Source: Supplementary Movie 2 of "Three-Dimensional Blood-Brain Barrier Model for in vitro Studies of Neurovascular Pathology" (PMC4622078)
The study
The authors build a blood-brain barrier model in a microfluidic device by lining a compartment with rat brain endothelial cells (EC), and test how dyes, immune cells, inflammatory signals and ischemia-like conditions affect it or are affected by it.

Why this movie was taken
It is a comparison condition without the endothelial layer (label "-EC"). Human neutrophils ("NF"), isolated from blood and stained with a green membrane dye, were loaded in the left compartment. The chemoattractant interleukin 8 ("+IL8", 100 nM in the methods) was added to the right compartment 2 h earlier to set up a gradient. The horizontal lines in the middle mark an array of narrow collagen-filled migration channels (5 µm high) joining the two compartments (50 µm high). Green fluorescence is overlaid on a grey image, apparently transmitted light. Imaging began about 10 min after loading. There are 8 frames; the printed clock runs from 1 to 22 min, so about 3 min apart. No scale bar.

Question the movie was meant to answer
With no endothelial layer present, what do neutrophils do over time when IL-8 is in the opposite compartment?

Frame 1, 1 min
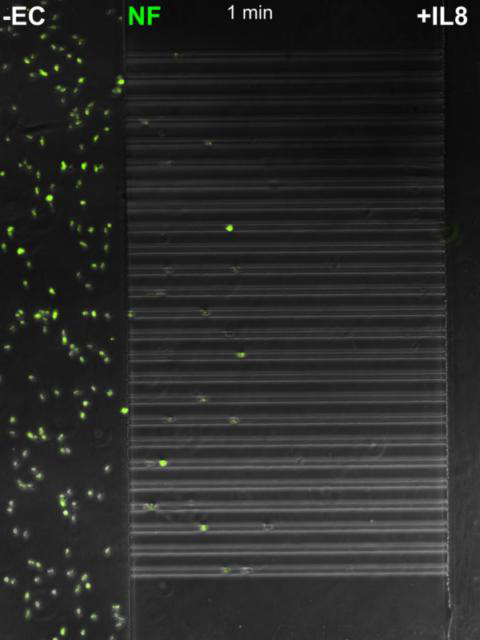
Human neutrophils are positioned to sense IL-8 diffusing from the opposite compartment through collagen-filled channels, with no endothelial layer to cross or to restrict the chemokine. Neutrophils are known to detect IL-8 through the receptors CXCR1 and CXCR2. Gi signalling then drives actin assembly at the side facing more IL-8, while myosin contracts the rear, so the cell crawls up the gradient. The channels are only 5 µm high, less than a rounded neutrophil's typical diameter, so a cell must flatten to enter and work its soft, lobed nucleus through the gel. This condition asks how readily they do this when no endothelium stands in the way, setting a reference for the lined device.

At this point most membrane-dyed neutrophils are still scattered as single cells and small clusters across the loading compartment. About twenty, however, already occupy channels, the most advanced a little under halfway along, and no clear cell has reached the IL-8 side. Because roughly 10 min passed between loading and imaging, this is probably early chemotactic entry, though flow during loading could have carried some in. One frame cannot show direction or speed; steady advance toward IL-8 in later frames would support chemotaxis.

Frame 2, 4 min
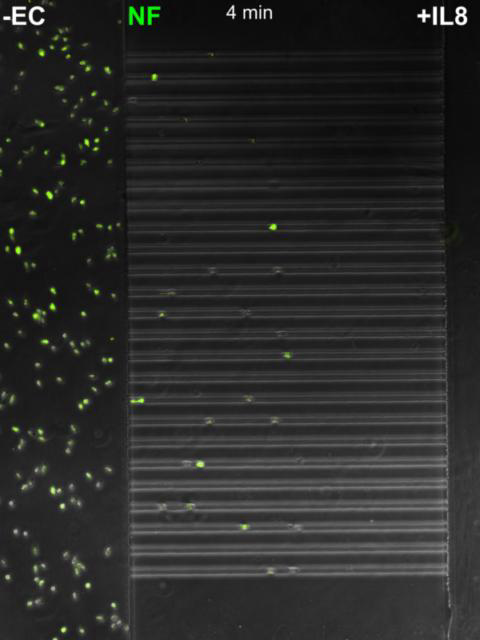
The neutrophils are now visibly migrating: essentially every cell I can follow in the channels has moved toward the IL-8 side, and none has turned back. Most covered about an eighth of the channel length in these 3 min, and the leaders are now near or just past midway. Their unequal progress argues against passive carriage by flow. One cell barely advanced, and two that were side by side in the same channel have separated, with one pulling ahead.

At least three new cells have entered. A brightly labelled neutrophil from a pair at a channel mouth is probably the compact cell now about 8% inside, and a barely labelled cell lies just within a nearby entrance. Another bright cell waiting near a mouth has probably become the stretched, dumbbell-shaped cell just inside, as if its front is through while its rear is still being drawn in, presumably by actin-driven extension followed by myosin contraction.

Cells in the open compartment have rearranged without an obvious common direction. The channel walls probably help keep migration straight, since human neutrophils in microfluidic mazes also move persistently along straight channels and make their directional choices at junctions (PMC5789854), so directionality here cannot be credited to IL-8 alone.

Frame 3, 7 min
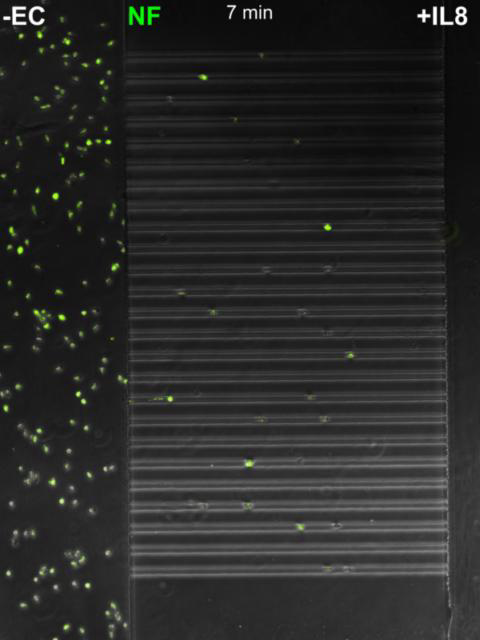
The neutrophils in the channels keep crawling persistently toward the IL-8 side. Most cover about a sixth of the channel length in 3 min, slightly more than before, and the leader is now about 70% across. None that I can follow reverses, and none has yet emerged. Independent motility still explains this better than flow: in one channel the rear cell closes on the one ahead, in another the leader pulls away, and one elongated cell barely advances. That laggard may be poorly polarised or held by adhesion.

The dumbbell-shaped cell has pulled fully inside, supporting the earlier reading of its entry. Its body is now compact, and dye-labelled strands trail behind it. These are probably a stretched rear or membrane left behind because adhesions released slowly as myosin contracted.

Few, if any, new cells have clearly entered, although several neutrophils now sit at or near the channel entrances. Recruitment from the open compartment therefore seems slower than travel once inside.

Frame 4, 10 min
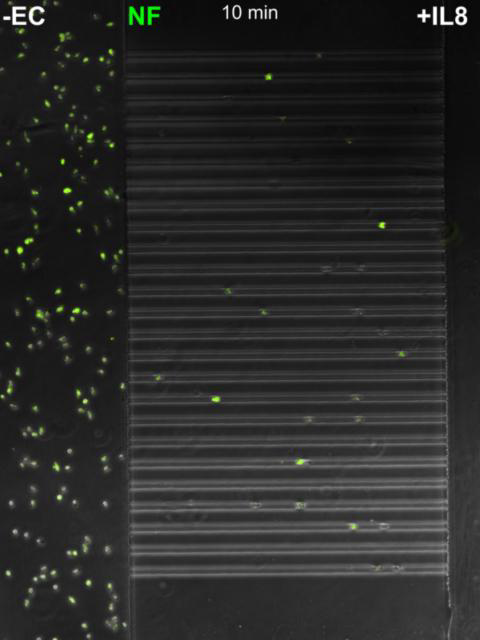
The neutrophils keep advancing toward IL-8 without a visible pause or reversal, again covering about a sixth of the channel in 3 min. The leader is now roughly 85% across, and none has emerged. Every cell I can follow moved at least a tenth of the channel, so the earlier laggard has resumed crawling, arguing against a lasting defect and for a temporary hold-up in adhesion or polarity.

Cells nearest the source show no general slowing, so the gradient probably remains readable, although confinement may also sustain their polarity. In two channels the front cell advanced less than its follower, narrowing the gap. In another, a weakly labelled cell that trailed a bright one at 4 min and could not be told apart from it at 7 min now seems to lie ahead, so it has probably squeezed past; the forward profile could instead be the bright cell's own front. Changing order within one channel would again point to independent motility.

Recruitment continues singly: one of two neutrophils paired at an entrance is probably the cell now inside, while its partner remains outside. The cell that trailed strands is compact, with no obvious residue behind it. This favours a stretched rear that myosin pulled in over shed membrane, though faint fragments could be missed.

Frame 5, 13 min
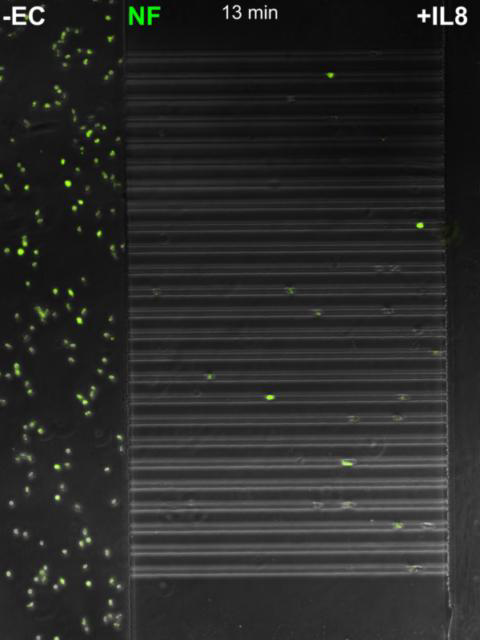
The leading neutrophils have nearly reached the IL-8 compartment, the foremost about 97% across, but none has clearly emerged. Advance now depends on position: cells that began the interval in the first half of the channels mostly covered a sixth to a fifth of the length, while many of those that began beyond 70% managed only about a tenth. Hardly any cell had started that far along before, so the slowing appears as they enter the last third. Those starting at 70–80% still had more channel left than they used, so for them this is not simply running out of track.

Without endothelium, something in the channel or the cells themselves must cause this. Receptor adaptation is one candidate: in other work IL-8 makes human neutrophils internalise CXCR1 and CXCR2 from about 10 nM upward (PMC6321254), well below the 100 nM loaded here. Near the source the receptors are therefore probably close to saturation and partly desensitised, so front and rear become harder to distinguish. Gel differences or cell variability could also contribute. Direction still holds, with no reversals. Followers are closing on front cells in several shared channels, as position-dependent slowing would produce.

A weakly labelled neutrophil previously at a channel mouth is probably the one now about a tenth of the way inside, so it entered within 3 min. Most neighbours remain outside without a common heading, so entry still limits recruitment.

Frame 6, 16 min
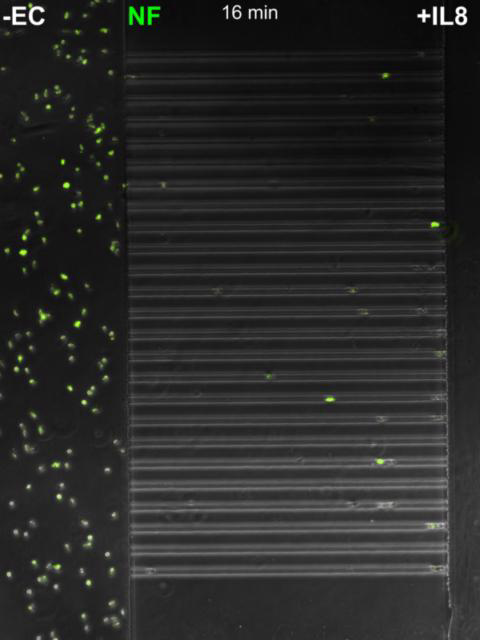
The leading neutrophils are now stalling and accumulating at the IL-8 end. The foremost cell, about 97% across, advanced only about 1% of the channel length, and several others closed up behind the exits. Cells that started in the first half still covered about 16–20%, against roughly 10–15% for most that started between 70 and 90%. Because both groups moved during the same 3 min, a general decline in the device is unlikely. The sharpest loss of speed is at the very end, where cells beyond 90% gained at most a few percent. Short steps there are expected if they do not leave, because little channel remains, so the finding is that they wait rather than exit.

Receptor saturation or desensitisation remains possible for the milder slowing. The exit itself may explain the waiting, since a cell there must leave gel and close walls that support traction for a much taller space. No neutrophil has clearly emerged, though one that rose out of focus in the 50 µm compartment could be missed.

Recruitment has picked up modestly. Two weakly labelled cells are newly inside: one about 11% along an apparently empty channel, the other about 7% along a channel whose earlier occupants are near its far end. Another stretches into an entrance. IL-8 therefore probably still reaches the loading side, while most neighbours show no common heading.

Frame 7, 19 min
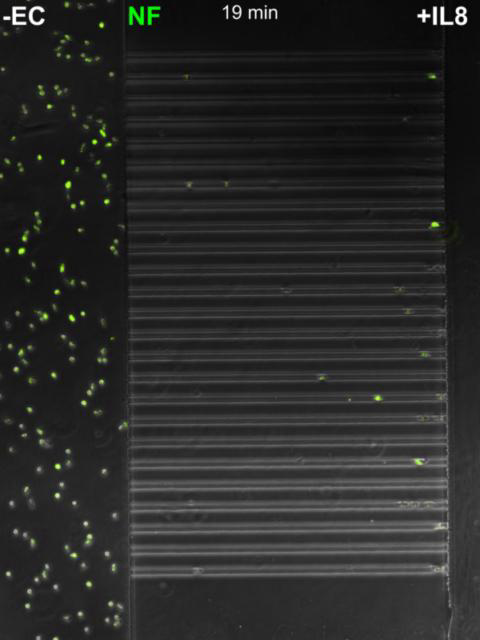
The neutrophils now keep crawling until roughly the last tenth of the channels, then stall. Two cells that started near 80% covered about 11% and 15% of the length, against 15–21% for those further back. Slowing over the last third is therefore real but mild, and the abrupt stop lies at the exit, which gives the exit itself more weight than gradual receptor saturation. Neutrophils bunch there, the brightest terminal cell has not moved, and no emergence is clear.

One cell that had reached about 98% now lies about 5% further back, the first apparent reversal. Near the exit a flattened IL-8 gradient or blocked advance could let a cell lose polarity or repolarise. In neutrophil-like HL60 cells in straight channels, weakly polarised cells can be turned while the rear of strongly polarised cells resists new input (PMC8595366), so this cell may have lost polarity while it waited.

Recruitment continues: the neutrophil stretched into an entrance is probably the one now 19% inside, and a cell at another mouth has apparently followed its predecessor, both advancing about 20%. Entry can therefore be fast once a cell engages a mouth.

A small labelled spot now lies behind one bright neutrophil, and a pale speck marks about where another bright one stood 3 min ago, so shedding of membrane remains plausible.

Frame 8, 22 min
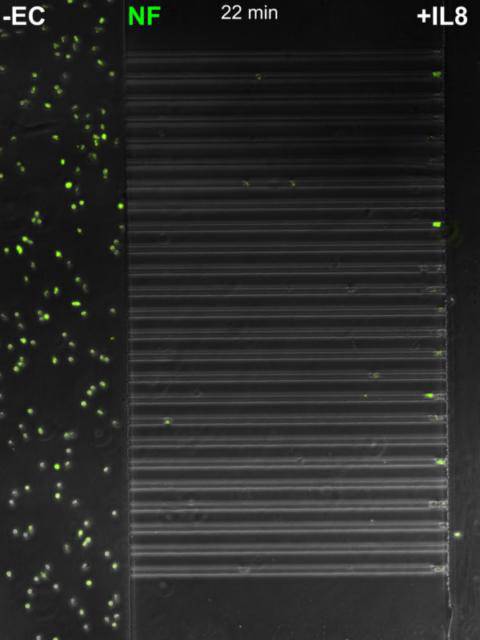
The first neutrophils have now probably completed the crossing. Two cells were waiting at one exit; the labelled one has gone while a barely labelled one remains, and a compact labelled cell lies just beyond in the IL-8 compartment, slightly off the channel's axis. Having lost wall contact, it has presumably rounded up. A second, weakly labelled compact cell sits just outside the wall beside another exit, where the front cell at about 99% has been replaced by its follower, so it too has probably emerged. The exit therefore delays crossing rather than blocking it, although the brightest terminal cell has advanced only about 1% and now looks blunt against the end.

The neutrophil that had slipped back from its exit has returned to about 97%, so its reversal was brief and its polarity toward IL-8 was not permanently lost.

Cells farther back still covered about 15–23% of the length, including two in the same channel, so the gradient or confinement still sustains fast crawling. Several queued followers closed up behind the exits.

Of the pair at a mouth, one neutrophil is now about 12% inside while its partner stays out, so entry remains one at a time.

The labelled spot behind one bright neutrophil moved about 5% forward, so it may be tethered to the cell or be a small motile fragment. The pale speck in another channel stayed put while its bright cell moved on, as shed membrane would.

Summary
Neutrophils sense IL-8 through CXCR1 and CXCR2, which polarise actin assembly toward the source and myosin contraction at the rear. At 1 min about twenty cells, many only weakly labelled, already occupied the collagen-filled channels, the most advanced just under halfway along. From 1 to 13 min they crawled persistently toward IL-8, mostly covering an eighth to a fifth of the channel every 3 min. Unequal speeds, changing gaps and one probable overtaking between cells sharing a channel favour active migration over flow.

Pooled over the movie, cells covered about 17% of the channel per 3 min in mid-channel, about 11–13% between 70 and 90%, and only about 1% once beyond 90%, where from 13 to 16 min onward they queued behind the exits. Cells farther back kept moving at about 15–23% per 3 min through 22 min, so the stall was local. One cell slipped back about 5% from its exit at 19 min and had returned by 22 min. Two neutrophils had probably emerged by 22 min. About ten more cells entered after imaging began, mostly one at a time, while most stayed in the loading compartment without an obvious common heading.

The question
Without endothelium, neutrophils enter the channels and migrate almost exclusively toward IL-8, about twenty reaching the far end within 22 min. The 1, 7 and 13 min frames show the directed advance, 16 min the accumulation at the exits, and 22 min the probable emergence, with compact cells beyond two channel ends. In the companion movie with a rat endothelial lining and IL-8, I found no neutrophil in the channels over 120 min, so the open device shows that the cells can make this journey when no layer stands in the way. In another companion movie, labelled neutrophils did enter a channel past a human endothelial lining within 28 min, so a lining as such is not an absolute block. These are single recordings.

The movie answers the descriptive question clearly, but the cause only partly. It contains no IL-8-free or uniform IL-8 condition. In other devices, neutrophils from healthy people did not migrate spontaneously in channels without chemoattractant (PMC4260850), which makes IL-8 the likely stimulus. Straight walls, however, sustain persistence, and in branching mazes IL-8 gradients gave dispersed rather than source-directed migration (PMC5789854). Straight travel here may therefore show stimulated motility guided by walls as much as gradient reading. Entry before imaging is unseen, and full crossing is barely sampled.

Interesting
First, neutrophils stall at the exits. I am confident of the accumulation but not its cause: loss of wall and gel traction, a flattened IL-8 gradient or receptor desensitisation (IL-8 internalises CXCR1 and CXCR2 from about 10 nM, PMC6321254). The milder slowing before the exit fits the last two better, the abrupt stop the first. Flared exits, a fluorescent tracer of similar size to IL-8 and varied IL-8 doses could separate these.

Second, entry appears to limit recruitment: cells inside move fast while neighbours wait at the mouths. I am moderately confident. The open compartment may have too shallow a gradient, or cells may have to deform to enter. Mapping the gradient, varying channel height and imaging nuclei would test this.

Third, several cells followed others along the same channel, and some narrowed the gap before reaching the exit (10 min). Leaders could open paths through collagen or release LTB4, which neutrophil-like cells produce when their nuclei are squeezed and which sustains their directional persistence (PMC12922757). This is speculative: about six of ten new entrants followed an earlier cell, but most channels were already occupied, so no preference is shown. Comparing entry and speed in used and unused channels, with collagen imaging and an LTB4-receptor blocker, would test it.

